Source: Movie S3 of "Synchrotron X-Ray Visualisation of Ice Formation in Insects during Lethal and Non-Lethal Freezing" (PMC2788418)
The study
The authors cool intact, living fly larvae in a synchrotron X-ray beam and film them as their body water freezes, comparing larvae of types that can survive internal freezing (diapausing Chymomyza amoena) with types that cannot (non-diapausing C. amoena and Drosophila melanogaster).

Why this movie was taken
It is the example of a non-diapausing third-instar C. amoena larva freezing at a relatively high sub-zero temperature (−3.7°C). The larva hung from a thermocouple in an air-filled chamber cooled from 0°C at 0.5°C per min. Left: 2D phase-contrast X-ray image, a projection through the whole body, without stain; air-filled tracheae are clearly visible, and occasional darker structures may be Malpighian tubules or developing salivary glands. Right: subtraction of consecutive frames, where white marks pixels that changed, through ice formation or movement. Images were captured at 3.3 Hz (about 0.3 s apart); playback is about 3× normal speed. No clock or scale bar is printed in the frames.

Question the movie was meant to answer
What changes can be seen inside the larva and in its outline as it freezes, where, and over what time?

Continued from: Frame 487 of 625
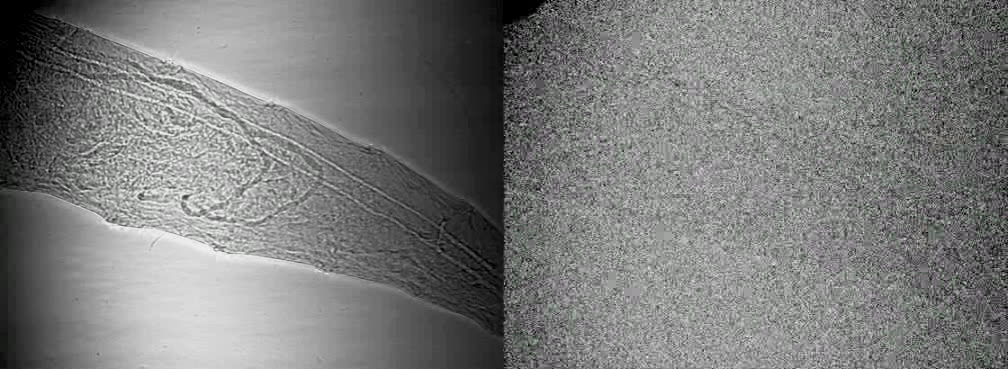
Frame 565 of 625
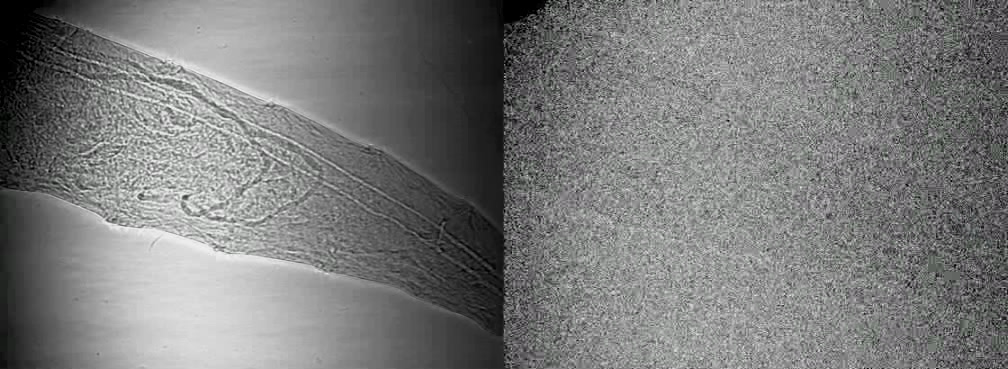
The larva is probably still freezing in small, isolated compartments, so the tissue retains some unfrozen cells or fluid late in the process. Over about 24 s, three local changes appear roughly 8 s apart: a weak cluster beside the darker tube and trunks, a bright compact spot among the fine tracheal branches near the tubule loops, and a smaller one just beyond the loops, close to the deeper trunk. Each is gone about 4 s later. Although their order runs along the body, they are separate spots with nothing linking them, so this is not evidence of a front. A weak spot near the start, at the edge of the tracheal web, lies where one appeared a few seconds earlier, so not every site changes only once.

Remaining pockets may need further cooling or their own nucleation, though this is a guess. The first two changes last through several sampled frames, so they are not single detector hits.

The cuticle and trunks stay still, which argues against muscle contraction. The coarse grain persists without clearly increasing, the trunks remain air-filled and the outline is stable.

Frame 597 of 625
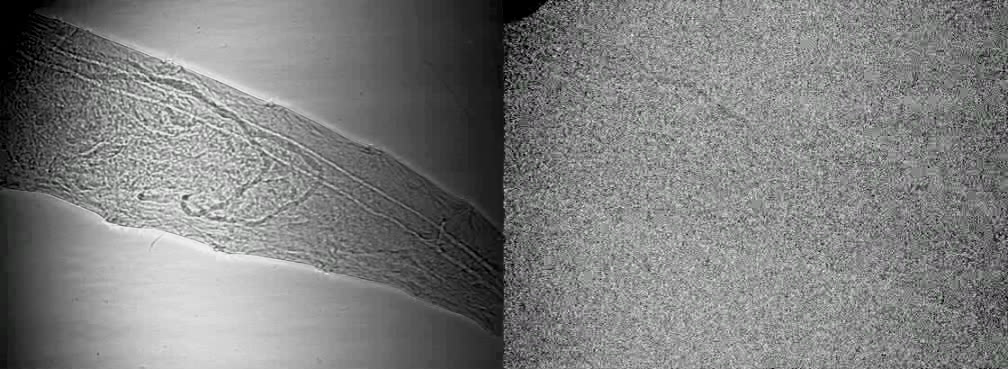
The larva's interior is nearly static over these 10 s or so, with no distinct new flash, so any compartments still unfrozen are either not freezing now or are changing too slowly for frame-to-frame subtraction to catch. Flashes recently came about 8 s apart, so a gap of this length could be chance and does not show that freezing is complete.

The darker tube beside the trunks again gives a faint line at the end, while the cuticle shows no clear matching change. That leans slightly toward local change at the tube, such as slow ice growth shifting its edge or residual visceral movement, but the trace is barely above noise and slight drift could still explain it.

The coarse grain around the fine tracheae and tubule loops persists without increasing, as lasting ice structure should. The trunks remain air-filled, the deeper one still slightly wavy beyond the loops. The bend and slight widening that accompanied freezing have not relaxed, so the ice still holds the body in its new shape. Whether cells are damaged cannot be read from these images.

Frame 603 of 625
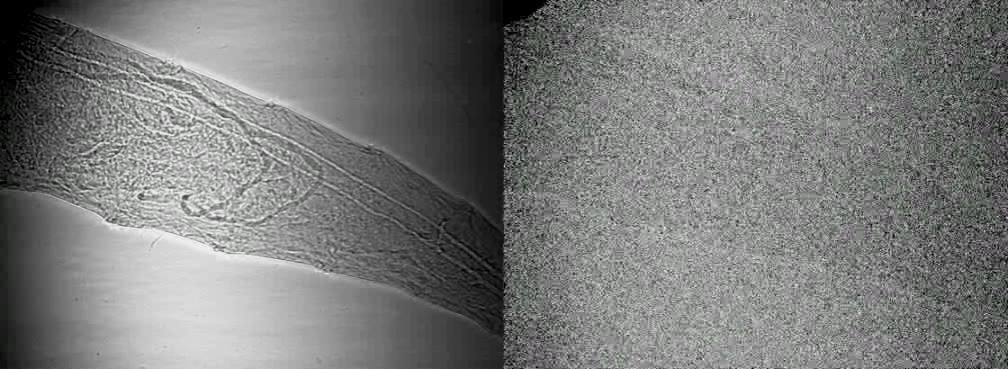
The larva's interior shows no new freezing event over these 2 s or so. No flash appears among the fine tracheae, tubule loops or trunks, and the small variation in the difference image extends into the surrounding air, so it is noise and compression rather than tissue change. The last clear flash was about 15 s ago, but events recently came about 8 s apart, so a gap of this length still does not show that freezing is complete.

The faint line along the darker tube shows through again when the image sharpens, then blurs into noise. Its coming and going may therefore reflect compression, so my earlier lean toward local change at the tube was too strong; slight drift or a weak residual of the tube's own contrast would also explain it.

The coarse grain, air-filled trunks and outline are unchanged, as expected if the ice inferred earlier is now a stable structure.

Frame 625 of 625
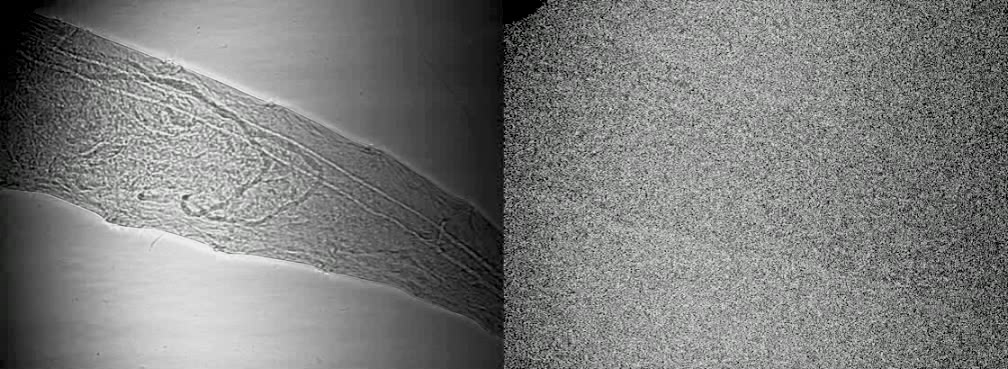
The larva ends the movie still, with no new freezing event over these last 7 s or so. No flash appears among the trunks, fine tracheae or tubule loops, and the final sharpening of the difference image includes the air, so it is compression. The quiet since the last clear flash is now about 22 s, nearly three times their recent spacing. That mildly supports few freezable compartments remaining at this temperature, but slow crystal growth or a longer chance gap remains possible.

Over the roughly 3 min, a local disturbance at about 4 s was followed by a one-way bend and by grain that deepened to about 90% of its final strength by 70 s. Scattered flashes accompanied it and dwindled, and the far end jerked once near 115 s. This fits gradual hemolymph ice with separate cells or pockets freezing abruptly, though the images do not say which. The body ends about 2% wider and bent, with the deeper trunk wavy beyond the loops. Its tracheae remain air-filled and no rupture is visible; cell damage and death cannot be judged here.

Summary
Larval organs and air-filled tracheae share one hemolymph space, so ice growing there can push organs, draw water from cells and leave persistent texture. After a small whole-body shift at 2.5 s, a local change ran through the tracheal web at about 3.6 s. Within a second the body began a one-way bend that slowed but never reversed, while fine grain appeared between the tracheal branches. Hemolymph ice therefore probably began at about 4–5 s, and a damped sway or a twitch alone does not fit.

The grain deepened steadily while the air outside stayed smooth. It reached about half its final strength by 30–40 s, 90% by 70 s, and then levelled off. Brief flashes began by about 17 s, were most frequent at about 45–70 s, and dwindled; the last clear one came near 167 s. The larva was quiet for the final 22 s.

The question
Inside, grain appears first in the half with the tracheal web and also builds beyond the tubule loops. It arrives last inside the loops, so freezing spreads unevenly without a sharp front. Fine tracheae and short dark bars disappear beneath it. About 300 separate flashes were detected within the body in the sampled frames and almost none in the surrounding air. The largest, at about 55 s, spans roughly a third of the body width under the trunk-side cuticle.

The outline changes too. The end beyond the loops moves toward the trunk side by about 7% of body width by 15 s and 12–13% in all. The body widens by about 2%, mostly between 35 and 75 s. Near 115 s that end jerks alone and keeps a very small extra displacement. Rupture is not seen. The nucleation site, whether each flash was inside a cell, and death remain unresolved. Among non-diapausing larvae of the related C. costata, 35% survived slow freezing to −5°C (PMC10880108), so death should not be assumed.

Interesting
1. Motion comes first, then grain, then flashes. The D. melanogaster larva filmed freezing at −4.2°C shows the same order, with a speckled patch moving along its body, and a diapausing C. amoena larva at −2.4°C also gains grain and flashes. The visible pattern of ice is therefore not, by itself, a sign of lethal freezing. My confidence is fairly high for the pattern and low for its meaning. Scoring survival of the same filmed larvae would test it.

2. Flashes are scattered, and many sites change once, but one site in the tracheal web changes repeatedly at about 80–105 s. Cells or fluid pockets may freeze independently after hemolymph ice forms, while repeats may be stepwise freezing or crystals shifting. I am moderately sure of separate events, less sure that any are intracellular; the largest is probably too big for one cell. Cryomicroscopy of dissected fat body at −3.7°C, with a membrane-integrity dye after thawing, would test this.

3. The deeper trunk beyond the loops turns from straight to wavy as grain builds, while its neighbour stays straight. Both stay air-filled there and keep most of their contrast. Ice may press unevenly on one trunk, and the later jerk may be stress released in the partly frozen body. My confidence is moderate for the shape change and low for the cause. X-ray tomography before, during and after thawing would test it.

